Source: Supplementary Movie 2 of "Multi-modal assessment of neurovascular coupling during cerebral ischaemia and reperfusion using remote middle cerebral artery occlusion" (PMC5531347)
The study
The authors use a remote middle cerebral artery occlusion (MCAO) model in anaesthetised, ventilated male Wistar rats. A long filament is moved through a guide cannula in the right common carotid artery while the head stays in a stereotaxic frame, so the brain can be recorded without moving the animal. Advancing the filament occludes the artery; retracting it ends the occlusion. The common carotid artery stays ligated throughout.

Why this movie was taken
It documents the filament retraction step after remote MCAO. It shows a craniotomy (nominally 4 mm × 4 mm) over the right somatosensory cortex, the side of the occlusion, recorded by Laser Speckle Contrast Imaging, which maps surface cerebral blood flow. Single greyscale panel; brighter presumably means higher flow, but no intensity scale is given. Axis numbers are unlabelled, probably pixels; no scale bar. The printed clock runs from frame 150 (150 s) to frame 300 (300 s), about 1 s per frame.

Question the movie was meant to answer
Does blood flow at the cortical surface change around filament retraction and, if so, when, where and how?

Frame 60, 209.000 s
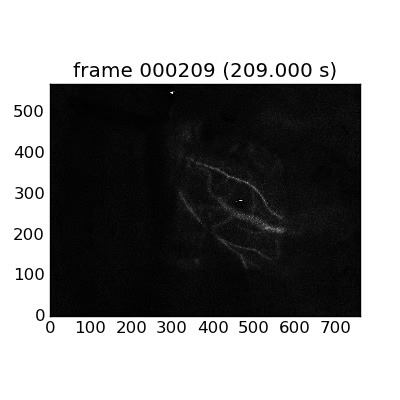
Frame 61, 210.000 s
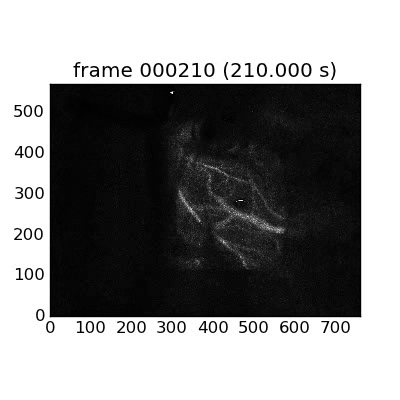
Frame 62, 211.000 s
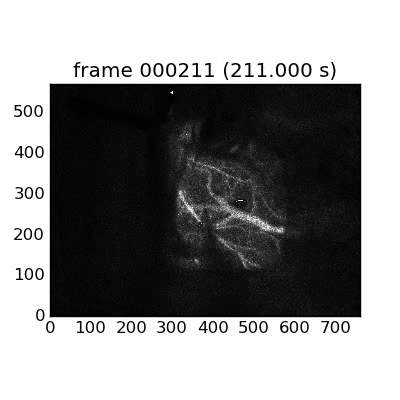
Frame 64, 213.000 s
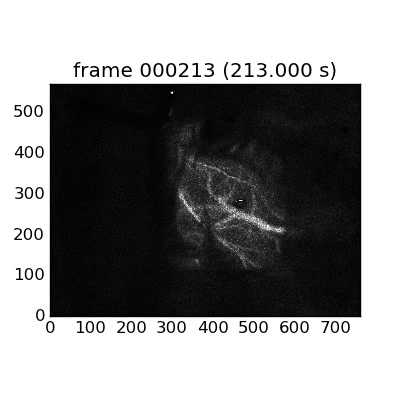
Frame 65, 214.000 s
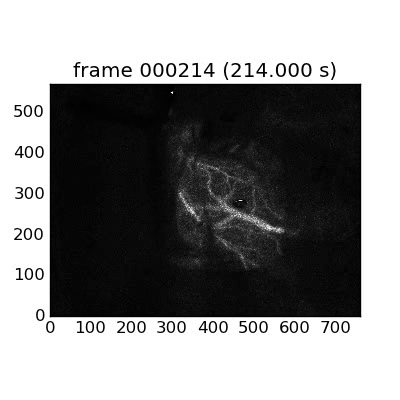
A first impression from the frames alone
One arterial segment loses flow signal as the rest of the cortex is reperfused, and stays lost. Seen: this stretch is the clearest arterial line through frame 60. It loses about half its contrast at frame 61, in the same second that vein, edge vessel and parenchyma brighten, and is close to tissue level from about frame 67 to the end. At the plateau it looks dimmer than in the ischaemic frames, so brighter tissue alone does not hide it. Known: leptomeningeal collaterals fill middle cerebral branches backwards during occlusion. Inference: reopening the trunk removes the driving pressure and opposing streams nearly stall here. The onset within one second favours a pressure switch over constriction, which would normally build over several seconds, but constriction could still contribute later.

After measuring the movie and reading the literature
Backup brain artery dims when main supply returns
When blood flow was restored after a blocked brain artery in one rat, a small surface artery that had probably been feeding the starved area from the other side dimmed within seconds, returning to the faint state it had before the blockage.

When the filament is withdrawn, half the imaged cortex brightens, yet one fine artery dims. That part of the first reader's account holds for the single event available. Along the outer stretch, signal above neighbouring tissue falls from 29.0 to 21.0 grey levels in frame 61 and settles at 5.6. It is by far the largest darkened object in the window; the next is the far end of a lower artery. Drift and saturation do not explain it.

Two details need correcting. About a third of the loss falls in the first second and the rest decays with a time constant near 3.6 s. And the segment's mean absolute signal first rises with the hyperaemic tissue, falling below its ischaemic level only from about frame 65, to end 36% lower. Brighter tissue hides the vessel early on, but at and beside the bend the core dims at once while tissue brightens.

The decisive comparison is Movie 1, the same field during occlusion. There the stretch is faint beforehand (excess 6.9) and clear afterwards (20.7). So 'stays lost' means 'returns to its pre-stroke contrast', which makes a clot or injury there unlikely. One caution: in Movie 1 its absolute brightness hardly changes (39.2 to 39.6) while everything around it dims, and the second artery follows the pattern only weakly.

The natural reading is a pial collateral: nearly idle between balanced pressures, used when the middle cerebral trunk is closed, idle again when it reopens. A lasting null just past the bend fits a watershed. This mechanism is inferred: direction, diameter and feeding artery are unmeasured, and a contribution of vessel tone to the slow tail is open.

The source paper, in the text, Figs 1, 3, 6 and Supplementary Fig 4 examined, reports averaged flow and suggests collateral recruitment only for the rebound during occlusion. The nearest work opened shows collaterals appearing and reversing at occlusion, without reperfusion; modelling explains their low resting flow. What remains new is the return step followed second by second in one rat, the expected converse of known behaviour.

A bolder possibility is that the null travels outward across the bend as flow reverses. Its position differs between frames 61-62 and the plateau beyond what noise gives, but it steps back in frames 65-66, and the early gradient tracks local tissue brightening and is not significant within the outer stretch alone. I leave it at 35%. Line scans during withdrawal in several animals would settle it.

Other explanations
1. Masking by brighter tissue. For: core intensity rises to f62 over the segment as a whole, and the f61-62 loss by position correlates with local tissue rise (0.77, 0.92). Against: at and lateral of the bend the core drops in f61 although tissue brightens, and the plateau is 36% below the ischaemic level. Contributes early; about 4% as sole cause.
2. Constriction or recoil of a dilated collateral. For: tau 3.6 s tail. Against: onset within 1 s; similar faint state before occlusion. Diameter not resolvable, so untested. About 8% alone, about 40% as contributor.
3. Clot or no-reflow in the segment. Against: similar faint state before occlusion. About 2%.
4. Drift, focus, glare, rescaling. Against: checks. About 1%.
5. The vessel is a vein. Against: thin, sharp and the clearest line under ischaemia, and it dims while broad drainage brightens. Identity not tested by colour or dye. Below 2%.

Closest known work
Nearest, opened: PMC7067739, rat LSCI and two-photon. Same: anastomoses with absent or low baseline flow appear immediately after distal MCAO, flow reversed. Differs: the authors state reperfusion was not included. Left as new: the return step at about 1 s resolution, the lasting null just past the bend, and the order of loss, in one rat.
Others opened:
- PMC4770060: LSCI anastomoses seen after MCAo, not at baseline; passages read do not show MCA reopening.
- PMC10621965: simulation of low baseline collateral flow, direction changes and watershed shift on occlusion; reopening not among the states modelled.
- PMC11526934: two-photon retrograde MCA-branch flow to 7 d, permanent MCAO with carotid reopening only.
- PMC9232412: review; reversed basal-artery flow back to basal at 24 h by ultrasound in neonates, not pial.
- PMC8699609, PMC12806518, PMC10996366 (no matching passage): not closer.
Armitage 2010 is cited in a check, not opened. Literature outside PubMed Central's open part could not be read.

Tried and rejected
First Movie 1 trace used a global shift and missed the vessel; retraced on its own ridge. Masking, drift and saturation tested; two of four parallel tracks invalid. Added after review: test of ordered loss, moving null with noise resampling, tissue-rise confound, and same-field test: the null position differs early and late, but the travel path is not clean. A clean reversal flash in the inner stretch was not found: bins lateral of the bend dip at f61-62 but are noisy. Tests that cannot be run here: direction, diameter, second animal. Ten literature searches gave no open paper with the same event.

